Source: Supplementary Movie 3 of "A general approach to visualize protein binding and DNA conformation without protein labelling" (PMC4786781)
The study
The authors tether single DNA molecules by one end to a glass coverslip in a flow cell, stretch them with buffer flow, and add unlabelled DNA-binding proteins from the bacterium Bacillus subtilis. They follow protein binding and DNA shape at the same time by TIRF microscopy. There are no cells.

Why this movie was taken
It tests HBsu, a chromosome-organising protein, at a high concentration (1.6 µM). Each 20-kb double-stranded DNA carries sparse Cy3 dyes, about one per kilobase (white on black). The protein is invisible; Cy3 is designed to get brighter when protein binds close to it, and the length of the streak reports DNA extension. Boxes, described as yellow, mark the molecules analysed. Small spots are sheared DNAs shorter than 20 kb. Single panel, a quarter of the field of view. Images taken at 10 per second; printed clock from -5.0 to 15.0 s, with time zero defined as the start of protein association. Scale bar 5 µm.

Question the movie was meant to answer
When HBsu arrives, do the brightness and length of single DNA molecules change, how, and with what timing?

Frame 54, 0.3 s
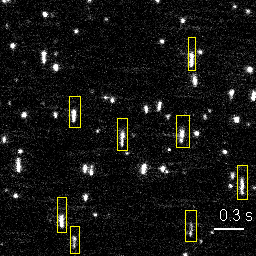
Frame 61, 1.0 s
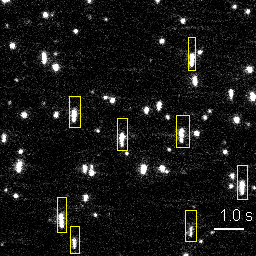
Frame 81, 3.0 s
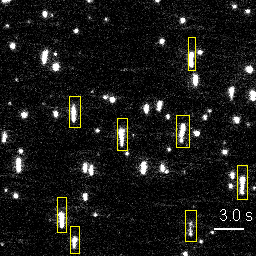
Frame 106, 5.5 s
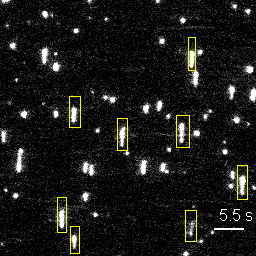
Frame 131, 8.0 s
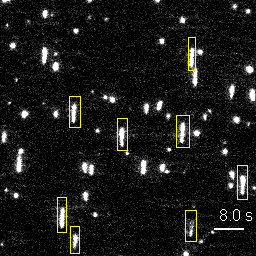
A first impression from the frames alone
DNA keeps lengthening for seconds after the Cy3 rise has almost stopped. By the earlier measurements, Cy3 on the least clipped molecules nears its plateau by about 1-2 s, while several chains lengthen until about 8 s. Length is therefore not set by Cy3-reported occupancy alone. A slow second step may follow binding: dimers rearranging, filling of the last gaps far from dyes, or a change from a bending to a stiffening binding mode. This is inference. Cy3 enhancement may also saturate locally before the whole chain is covered, which would give the same decoupling.

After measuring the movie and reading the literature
DNA re-lengthens more slowly than its dyes brighten
After a bacterial DNA-packing protein floods in and shortens single DNA molecules, all eight boxed molecules came within 10% of their final dye brightness (at 1.4 to 5.8 seconds) before they came within 10% of their final re-lengthening (at 4.6 to 7.0 seconds), although the screen brightness of most was clipped.

What cannot be tested comes first. The movie is clipped by its display in most chains, and no other movie shows HBsu loading, so the mechanism is open. The timing is not.

HBsu at 1.6 uM collapses each DNA and then lets it lengthen again, in 8 of 8 boxed chains, by motion of the free end. Mean length falls to 0.61 at 0.6 s and returns to 0.81 at 3 s, 0.89 at 8 s and 0.915 by 13.5 s. From a common start, length recovers more slowly than Cy3 rises in 8 of 8 chains, clearly in 5. Cy3 reaches 90% at 1.4-5.8 s, length at 4.6-7.0 s. The first reader's Cy3 plateau by 1-2 s holds only in chain G. G is also the only nearly unclipped chain: 1.92-fold by 1.5 s and 1.96-fold at the end, while length grows from 14 to 16.7 pixels. The other faint chain, H, keeps brightening for several seconds.

R82A, which binds without compacting, brightens strongly, yet in 9 of 9 chains length is steady once brightness plateaus. Brightness does inflate fitted length while it changes, which weakens anything before about 3 s. Flow is still ramping too: chains lengthen before protein arrives, as steeply as during 3-8 s, but published controls show too small a ramp to make the whole recovery.

The source paper already contains the result. Its text gives compaction then re-extension by tight bending and weaker filament formation; Fig. 3a plots intensity bending over near 3 s while length climbs to 30 s. If Cy3 counts both steps and lengthening only the second, Cy3 must look nearer to finished.

One narrow point is left. Refitting the steady-state model to points read by eye, Cy3 of 2.0 should allow no length below 0.73-0.79; the published average shows 0.60. Bound HBsu might rearrange, or gaps might close. But Cy3 nonlinearity, flow ramp, replicate differences and uneven tension could all make this gap. Slower recovery at 400 nM favours further binding over a fixed-rate rearrangement, and the washout loop appears as a hint in only 1 of 2 chains. The nearest HU rearrangement paper I opened, PMC3783175, concerns hours.

Verdict: real, already plotted; an extra step after binding is possible, not shown. Unclipped traces at two HBsu doses, steady flow and two dye densities would decide.

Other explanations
1. Cy3 not linear in occupancy, or blind to protein far from dyes. For: the paper notes HBsu shortens DNA before PIFE rises because dyes are sparse and PIFE is short-ranged. Against: steady-state Cy3 still rises from 400 to 5,000 nM. About 35% as main cause of the extra lag; untested.
2. Flow ramp. For: 8/8 chains lengthen before protein arrives, 0.014-0.034 per s, as steep as 0.011-0.023 per s at 3-8 s (noisy, since naked chains are dim); published traces rise about 0.04 before zero and R82A goes about 0.90 to 0.97. Against: too small for a 0.3 rise; R82A flat after 4 s; 20-40 nM traces drift only about 0.02-0.05. Contributor 70%, sole cause under 5%.
3. Uneven tension: at 40 nM HBsu compacts the low-tension free end most (Supp. Fig. 14b), so length may follow one slow region while Cy3 averages the whole chain. Untested at 1.6 uM; about 20% as main cause.
4. Bleaching hiding a Cy3 rise: half-life at least 300 s, so about 2% in 8 s and 5-6% in 25 s. Could hide the late creep, not the 1-8 s difference.
5. Clipping gives a false Cy3 plateau: serious in 6/8 chains, but G and the published trace keep the lag. Sole cause under 5%.
6. Brightness inflates fitted length: real, R82A fits grow 22 to 26 px as Cy3 rises; gone after plateau. Main cause after 3 s under 10%.
7. Drift: tether edge is still.

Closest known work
PMC4786781 (source, opened): nearest; same experiment, plots the decoupling and explains re-extension by second, weaker binding. Left over: length lying below the steady-state model at the same Cy3, which I did not find discussed.
PMC3783175 (passages opened): E. coli HU rearranges on DNA over about 2 h by AFM, stiff first, then flexible. Same idea of change after binding; hours not seconds, other direction, no binding signal.
PMC3498176 (passages opened): IHF, extension non-monotonic in dose, slow hysteresis at 50 mM KCl; different protein, no binding reporter.
PMC7373190 (passages opened): Cren7/Sis7d, stepwise compaction in flow; no re-extension in the passages read.
References 18-20 of the source (HBsu/HU dual modes) were not opened.

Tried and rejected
Two- versus one-exponential length fits: favoured on averages (dBIC 16 for all, 23 for A-F), but only weakly in 2 of 8 single chains (best +3.3) and disfavoured for the faint pair G and H (-8.7), so no separate rate is claimed.
Loading/washout loop from Movies 3 and 4: baselines bleach (G 3.4-fold, H 2.2-fold at washout start); 1 of 2 chains hints at a loop; no claim. Late Movie 4 edge fits fail on dim chains.
Figure curves were not in the sandbox, so they were read by eye.
First-draft wording 'Cy3 near final within 1.5 to 4 s' was too narrow; A and several others are later.

